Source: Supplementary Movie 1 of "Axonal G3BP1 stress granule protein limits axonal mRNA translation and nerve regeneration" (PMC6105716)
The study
The authors ask whether G3BP1, a stress granule protein, has a role in axons of rat peripheral sensory neurons, in the handling of axonal mRNAs and in axon growth.

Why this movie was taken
It is a photobleaching (FRAP) test of local protein synthesis in axons of cultured adult rat dorsal root ganglion (DRG) neurons. Both panels show the reporter GFP-MYR 5'/3'nrn1: GFP with a myristoylation tag that limits its diffusion, made from an mRNA carrying the 5' and 3' untranslated regions of Neuritin1 (Nrn1). Left: neuron co-expressing BFP (control). Right: neuron co-expressing G3BP1-BFP. Only GFP intensity is shown, in false colour from 0 (black/blue) to 255 (red/white). Dashed boxes mark the bleached regions. Frames before 0 sec are pre-bleach; 0 sec is the first post-bleach frame. Post-bleach images were taken every 30 s for 15 min; the clock is printed at the top left of each panel. Scale bars 10 µm.

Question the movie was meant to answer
How does reporter fluorescence in the boxed axon region behave over time after bleaching, and does it differ between the two conditions?

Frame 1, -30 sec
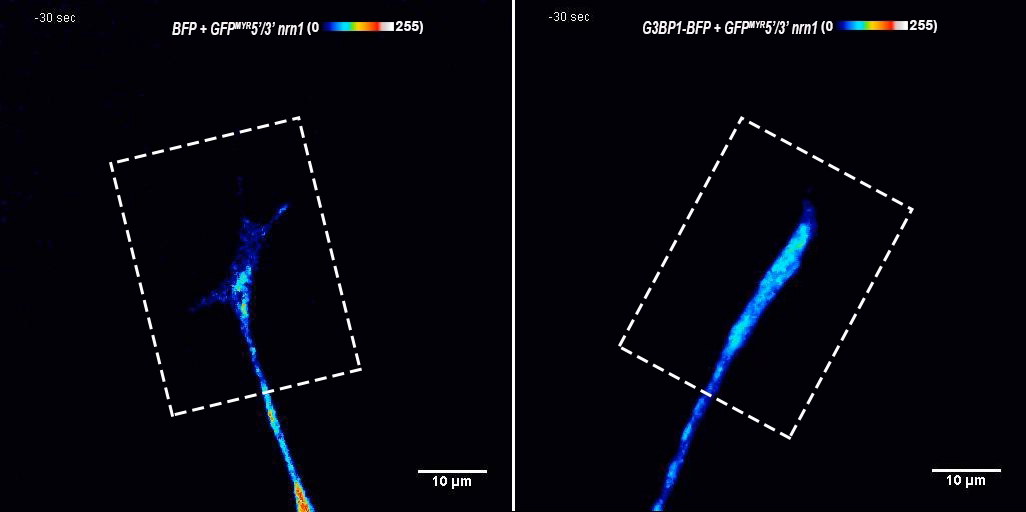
Each panel shows the end of a sensory axon, far enough from its cell body that it can make some proteins itself from transported mRNAs. Neuritin1 mRNA is one such message, and in sensory neurons its 5' untranslated region is the main signal that targets it to axons (PMC13070893); the reporter mRNA should therefore be carried and translated in a similar way. The myristoyl group tethers new GFP to membrane and slows its spread, so recovery over many minutes can include locally made GFP. It will not be purely local, because shaft GFP can enter and new GFP takes minutes to become fluorescent. G3BP1 granules in peripheral axons hold mRNAs and attenuate their translation (PMC11892601); extra G3BP1 might therefore lock up the reporter mRNA and blunt recovery.

Before bleaching, both terminals already hold reporter. The control axon ends in a growth cone with thin, filopodium-like processes, dim at its edges and richer in its core, while its shaft outside the box holds more GFP, a reserve that could leak in later. The G3BP1-BFP axon ends in a thick, club-shaped tip, filled fairly evenly and about twice as strongly as its shaft. This standing pool reflects past synthesis, delivery and turnover, so it says nothing yet about current translation, and one axon each cannot tie tip shape to G3BP1.

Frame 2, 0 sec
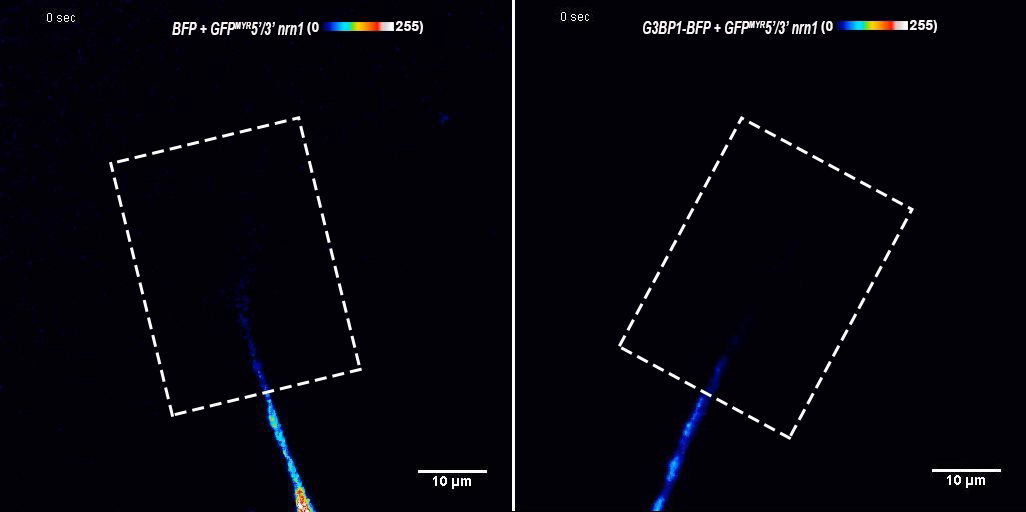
Both terminals have just lost most of their visible reporter because the laser destroyed the GFP fluorophore; the bleached protein itself presumably remains on the membrane, and the reporter mRNA and ribosomes should be largely spared. The axon's visible pool is therefore reset, so that signal appearing from here on must be GFP that matured after the bleach or unbleached GFP arriving from the shaft.

The shafts outside the boxes keep their reporter, and the control's remains the larger reserve. Neither terminal starts at zero: the control axon retains a faint trace along its shaft into the growth cone core, while the G3BP1-BFP axon goes dark through its club-shaped tip but keeps a signal just inside the box that fades toward the tip. That gradient could be incomplete bleaching at the edge or GFP already creeping in from the shaft, so the distal terminal is the safer place to judge local synthesis. Nothing here yet separates the two conditions.

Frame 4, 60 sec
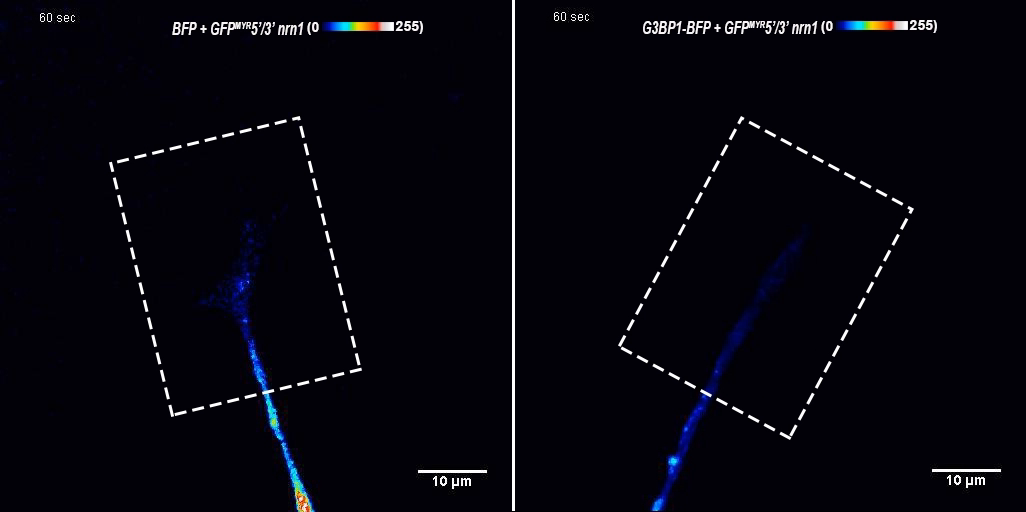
Both terminals begin refilling with fluorescent reporter from the shaft end within the first minute, probably mostly with GFP that already existed. In the control axon, the neck inside the box brightens first and already exceeds its pre-bleach level at 60 sec, while the growth cone core regains about a quarter of its signal, weak and grainy, and the fine processes less. In the G3BP1-BFP axon, refilling is graded: the base of the tip brightens first, and the far end regains only a few percent of its starting signal by 60 sec. The shaft around the box edge dims over the same minute. That looks like redistribution from shaft to tip.

This minute is too soon for much new translation to show, since GFP typically needs minutes or longer to fold and mature; even a fast-maturing GFP has a half-time of about 7 min in yeast (PMC8938947). The trace of signal more than 20 µm inside the G3BP1-BFP box by 30 sec also seems fast for a purely membrane-tethered protein, so a small soluble fraction or GFP recovering from a reversible dark state may contribute. The control's stronger recovery cannot yet be credited to translation, given its larger reserve.

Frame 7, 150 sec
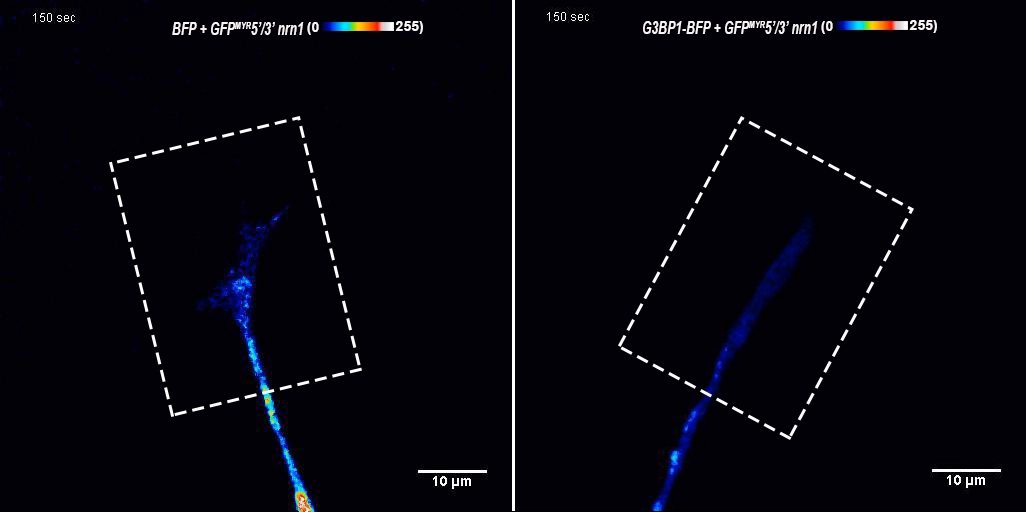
The control growth cone gains fluorescent reporter quickly, while the G3BP1-BFP tip gains it slowly but without pause. In the control axon, the core rises from about a quarter to nearly two thirds of its pre-bleach signal between 60 and 150 sec and becomes brighter than the growth cone's rear just behind it, and one forward process takes on a lasting signal. Simple spread from the shaft should fall off steadily toward the tip, so this local peak suggests that the core holds more membrane or traps arriving vesicles, as its richer pre-bleach signal also implied, or that it makes reporter itself. GFP translated before the bleach but still maturing could contribute, since it was not yet fluorescent.

Supply remains a strong alternative: the neck farther back is still the brightest part inside the box and well above its pre-bleach level, so much GFP is entering from behind. The G3BP1-BFP tip roughly doubles its faint signal, yet holds only about an eighth of its starting pool, and the signal still falls from base to end. That gradient points to slow filling from a shaft that has itself dimmed. The different rates fit less translation with extra G3BP1, but unequal reserves would produce them too.

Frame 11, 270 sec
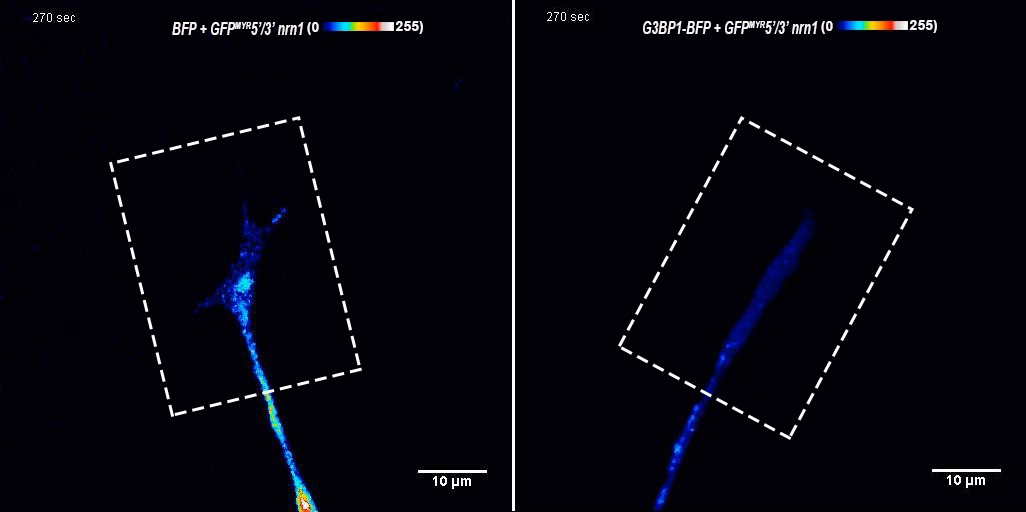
The control growth cone keeps accumulating reporter in its core, where scattered grains at 150 sec become a broader, denser patch that is back to about its pre-bleach signal by 270 sec and now outshines the neck. The neck brightens to about twice its pre-bleach level at 210 sec and then falls back, so reporter is building up in the core rather than advancing as a uniform front. Myristoylated GFP could be made there, or arrive from the neck and be retained on the core's abundant membrane and vesicles. The fine processes stay much weaker, though their signal is becoming more continuous, probably as existing membrane refills.

The G3BP1-BFP tip is also still gaining, from about an eighth to a fifth of its starting pool, with no local peak. The rise reaches the whole tip and is becoming more even as the distal part catches up. Grains in its shaft shift and dim, but none visibly carries a bright load into the tip, so a diffuse supply, slow local synthesis or both could feed it. Some newly made GFP could have matured by now, so the widening gap is more compatible with translational repression by G3BP1 than the first minute was. The control's larger reserve still leaves unequal supply open, and only blocking translation would separate the two.

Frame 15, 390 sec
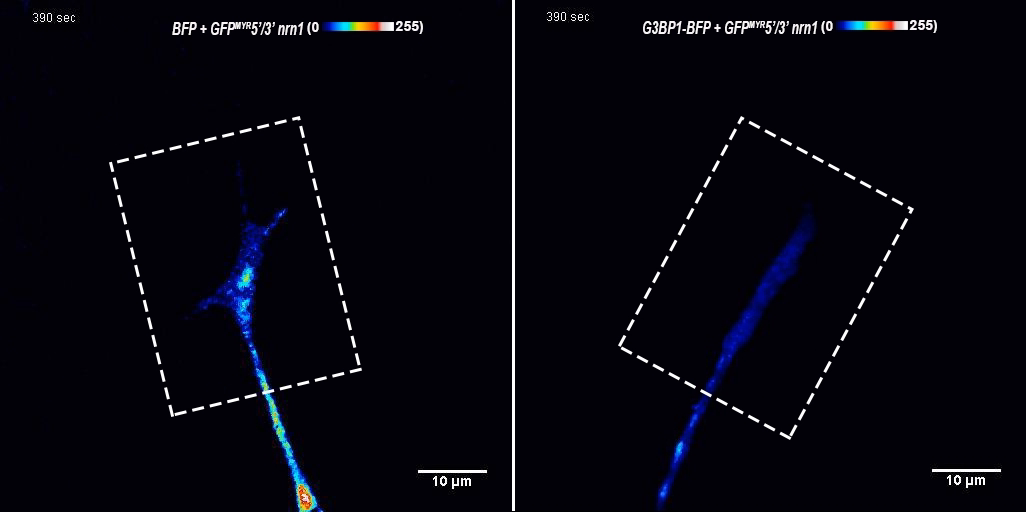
The control axon is now mainly moving reporter forward within its terminal. The pool inside the box grows only slightly from 270 to 390 sec, while the neck loses much of its excess and the core and front of the growth cone gain. The core is the growth cone's brightest point and rivals parts of the shaft near the box edge. Capture of GFP on vesicles or membrane moving forward out of the neck would explain this without new protein, although some local synthesis could hide within it. A long, thin forward process becomes detectable again; a trace of it was present before bleaching, so an existing filopodium refilling is likelier than a new one growing.

The G3BP1-BFP tip continues its slow rise, to about a quarter of its starting pool. Its fine grains in the box are fewer and its signal is now fairly even, nearly as bright as the dimmed shaft behind it. With little gradient left to drive entry, further gain from the shaft should slow. A low yield of new reporter fits repression by G3BP1, though low reporter mRNA or a depleted shaft in this axon would look the same.

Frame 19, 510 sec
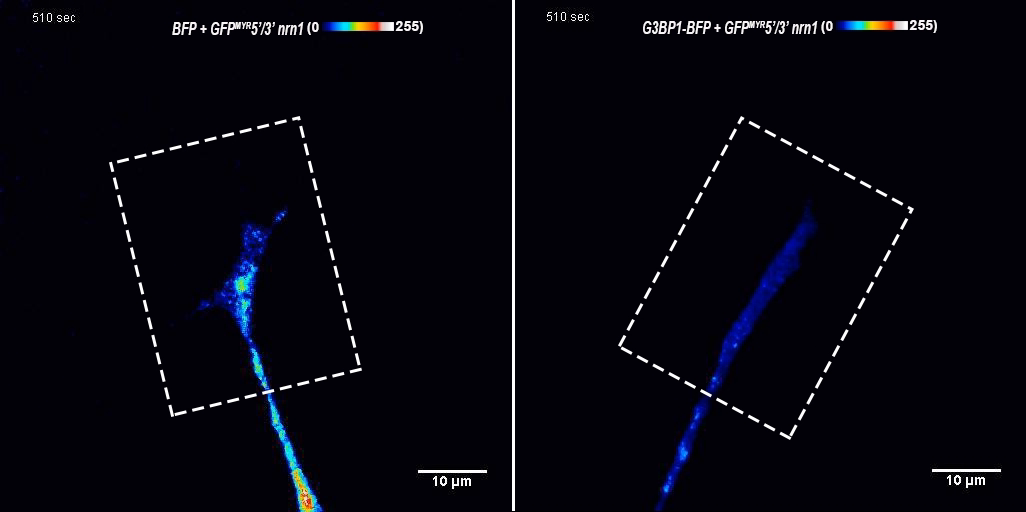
The control terminal takes in another share of reporter and then levels off. The pool inside the box rises by about a fifth between 390 and 480 sec, and the core patch broadens and joins signal at the rear of the growth cone, while its peak rises little. By 510 sec the gain has stopped, so arrival plus any synthesis may be approaching balance with spread, loss and bleaching by imaging. The neck brightens sharply at 420 sec, just as the shaft immediately outside the box is at its dimmest, and that stretch of shaft then refills. This sequence suggests that shaft GFP is still moving in. The long forward process fades from view by 510 sec, through retraction, a focus shift or signal below detection.

The G3BP1-BFP tip still gains slowly, to a little over a quarter of its starting pool, mostly as a diffuse signal. A few small grains lie near its base, perhaps vesicles entering from the shaft. The lasting difference remains compatible with G3BP1 repressing translation, but the control's continuing supply keeps that unproven.

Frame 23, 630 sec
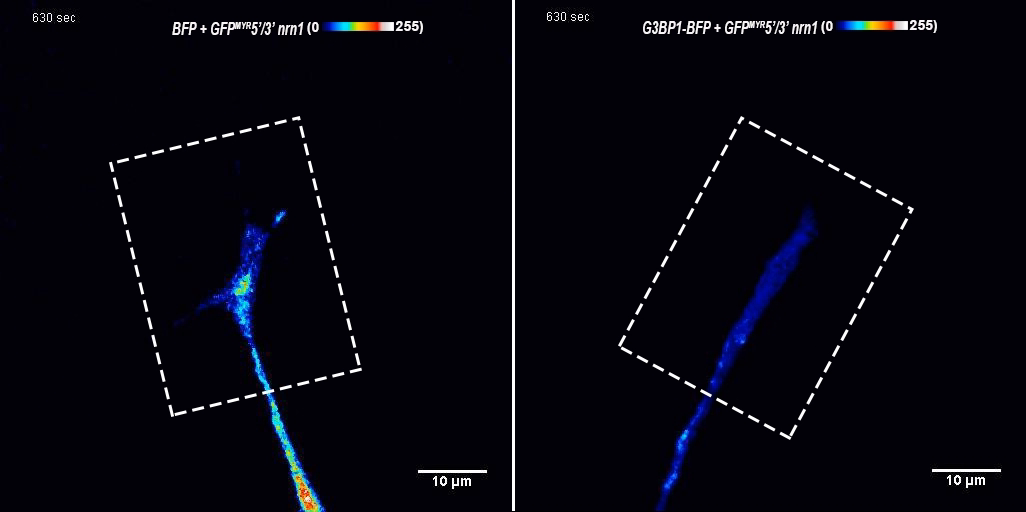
The control growth cone is near a plateau: its core holds the reporter it has gathered, with little net gain beyond frame-to-frame fluctuation, while GFP becomes more evident in its processes. The side process shows a more continuous signal from 570 sec, but its far end was already faintly detectable at 510 sec, so existing membrane is probably refilling rather than growing. The short forward process also brightens. Faint traces of the long forward process return, so detection limits explain its earlier disappearance better than lasting retraction.

The neck dims after 540 sec without a matching jump in the core. Shaft supply therefore looks uneven, and the core's stability fits retention or balanced synthesis and loss.

The G3BP1-BFP tip is still creeping upward, most clearly toward its end, and reaches about 30% of its starting pool by 630 sec. One grain near its base advances only about 1 µm in these two minutes, far slower than free vesicle transport, so it may be tethered or dragged by slow membrane flow. The difference between the axons endures, but its cause remains unresolved.

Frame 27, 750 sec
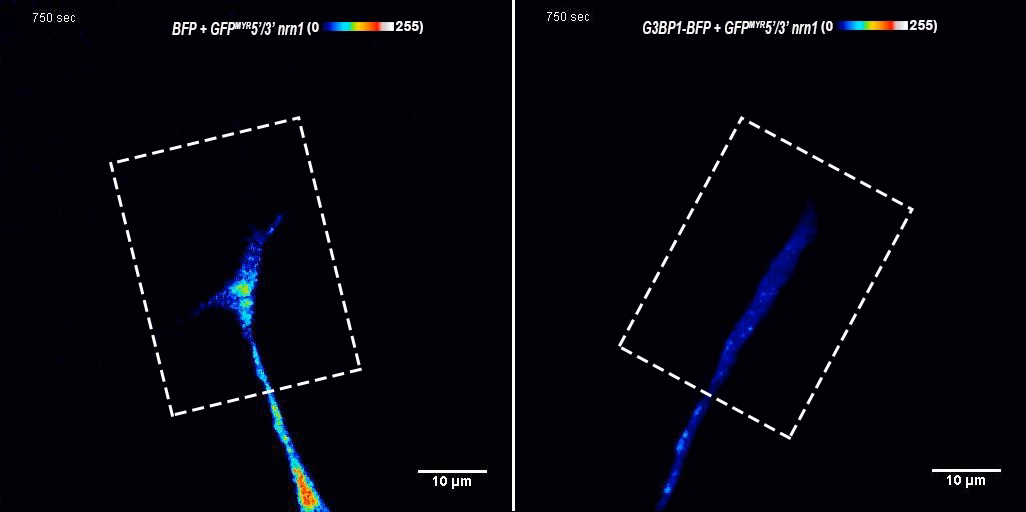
The control growth cone is rearranging its reporter within a nearly constant pool. Its core gains, tightening by 720 sec and spreading toward the rear by 750 sec, while the front of the growth cone loses about a third of its signal and narrows, and its leading edge and long forward process are no longer detectable. GFP and membrane therefore seem to be drawn back from the front into the core, although a focus change at this thin edge could add to the loss. The short forward process loses its bright end after 690 sec, and the side process carries a brighter grain at 660 to 690 sec that is gone by 750 sec, so GFP passes in and out of these thin extensions.

A bright patch appears in the shaft just outside the box at 660 sec, but no bolus can be followed through the neck, so neither transport nor synthesis is singled out as maintaining the core.

The G3BP1-BFP tip now stops gaining overall, at about 30% of its starting pool, although its middle still brightens slightly. The grain near its base may have crept about 2 µm forward, unless another replaced it, so some vesicle entry is possible but adds little. With over 12 minutes for new GFP to mature, weak translation remains plausible but untested.

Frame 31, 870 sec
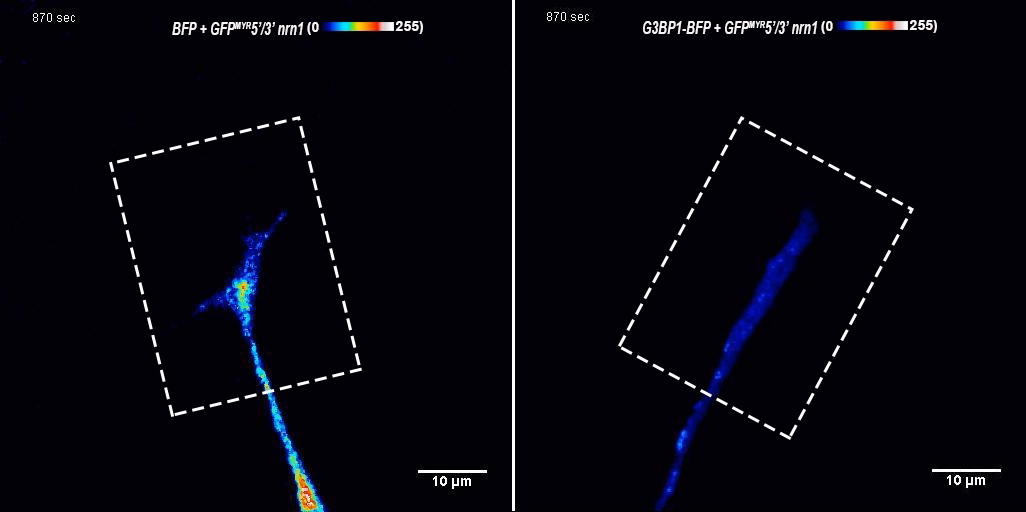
The control growth cone remains at its plateau, with reporter gain and loss roughly matched. Its core peak sharpens at 780 sec, softens by 840 sec and strengthens again by 870 sec, so no net rise is clear. The fine processes keep a weak, fluctuating signal and show no lasting extension. Supply from behind continues: a dense patch lies in the shaft just outside the box at 810 sec, and one sits about 3 µm nearer the growth cone by 840 sec, where it stays. This may be a vesicle cluster that advanced and paused, but it has not reached the core.

The G3BP1-BFP tip still gains nothing clear. The small bulge along its side by 840 to 870 sec suggests that its membrane is still remodelling. The grain near its base cannot be followed after 780 sec, so its possible advance remains doubtful. After 14.5 min, the persistent gap fits weaker reporter translation with extra G3BP1, although unequal reserve and mRNA level remain uncontrolled in this single pair.

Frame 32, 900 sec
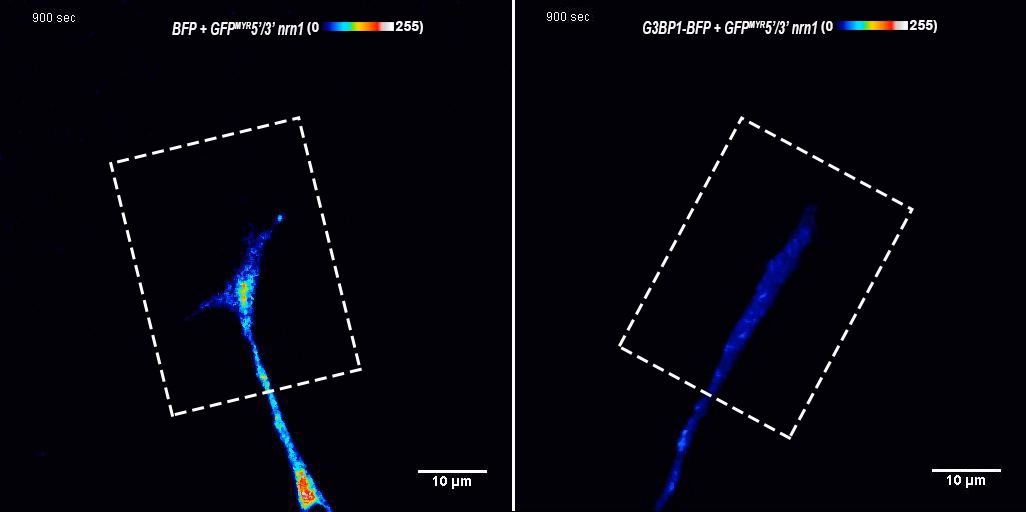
The control growth cone ends the 15 min still at its plateau, with reporter retained in its core: the peak softens from 870 to 900 sec, within its earlier fluctuations, while the core's total hardly changes. GFP shifts within the short forward process, whose end gains a bright spot while the stretch behind it dims. This may be membrane or a vesicle collecting at the tip, but it is too brief to call growth. In the neck, one grain stays put while its neighbour at the box edge fades, so no delivery to the core is visible.

The G3BP1-BFP tip remains faint, at about a third of its starting pool. Its end tapers slightly, suggesting remodelling without reporter gain.

Overall, the control axon rebuilt more than its original pool, with a time constant of about 3 min and a concentrated core, whereas the G3BP1-BFP axon refilled about half as fast and stopped at about a third. This is what repression of Nrn1 reporter translation by G3BP1 would predict. Unequal supply remains an alternative: the control shaft outside the box became richer over the movie, while the G3BP1-BFP shaft lost about half its signal. Reporter mRNA level is also unknown. Normalized recovery across many axons, with a translation inhibitor, would test it.

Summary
Sensory axons carry mRNAs to their endings and can translate some of them there. This reporter links the Neuritin1 untranslated regions to membrane-tethered GFP, so slow recovery after bleaching can include locally made protein. At 0 sec both terminals lost most fluorescence, while their shafts kept a reserve. During the first minute both refilled from the shaft end, too soon for much newly translated GFP to mature, so redistribution probably dominated. The control growth cone then concentrated reporter in its core, which was back to its pre-bleach signal by about 270 sec; the boxed pool reached about 1.2 to 1.3 times its original level by 480 sec and stayed there. From about 690 sec the front of the growth cone dimmed and narrowed while the core held its gains. The G3BP1-BFP tip rose slowly and continuously for about 10 min, first graded from its base and later even, and levelled off near a third of its starting pool. G3BP1 granules in axons sequester mRNAs and attenuate their translation (PMC11892601), so extra G3BP1 may have held reporter mRNA untranslated, but neither mRNA nor granules were imaged.

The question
The movie answers the descriptive question clearly for this pair: recovery differs in speed and extent. The control box recovers with a time constant of about 3 min to slightly more than its pre-bleach signal, and the G3BP1-BFP box with one of about 6 min to about a third. The contrast is smaller in absolute terms, because the G3BP1-BFP tip began with more than twice the control's pool; it regained roughly two thirds as much signal as the control did. The mechanism is answered only partly. Weaker local translation with extra G3BP1 fits. However, the control shaft became richer while the G3BP1-BFP shaft lost about half its signal, and the control's rapid recovery is faster than most GFP maturation, so supply matters. In the companion movie with a Gap43 reporter, the two axons recover alike, to about 60%, although the G3BP1-BFP shaft there also dims by half; this argues against a general failure of recovery with G3BP1, though it uses another fluorophore and again one axon each. No translation inhibitor is shown here, and reporter mRNA was not measured.

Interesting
1. The control core ends with about 1.3 times its pre-bleach signal, while the fine processes stay weak and the front loses signal. The core may translate reporter, trap it on membrane or collect it from the withdrawing front. The pattern is fairly certain, the cause is not. Image membrane and nascent reporter protein, with and without a translation inhibitor.

2. The control shaft's bright region behind the box broadens from about 1 µm to about 2 to 2.5 µm, starting by about 480 sec, and the shaft there gains reporter. It could be a varicosity collecting vesicles or an emerging branch. I am fairly sure of the widening, but not its identity. A wider field with vesicle and microtubule markers would tell.

3. The G3BP1-BFP tip fills from its base, evens out to about the brightness of its depleted shaft, and then stops. Its plateau may therefore be set by exchange with a limited reserve rather than by synthesis alone. I am confident of the gradient and the plateau, less of their cause. Compare non-myristoylated GFP, bleach fixed axons to detect dark-state recovery, and bleach the shaft as well to cut supply.

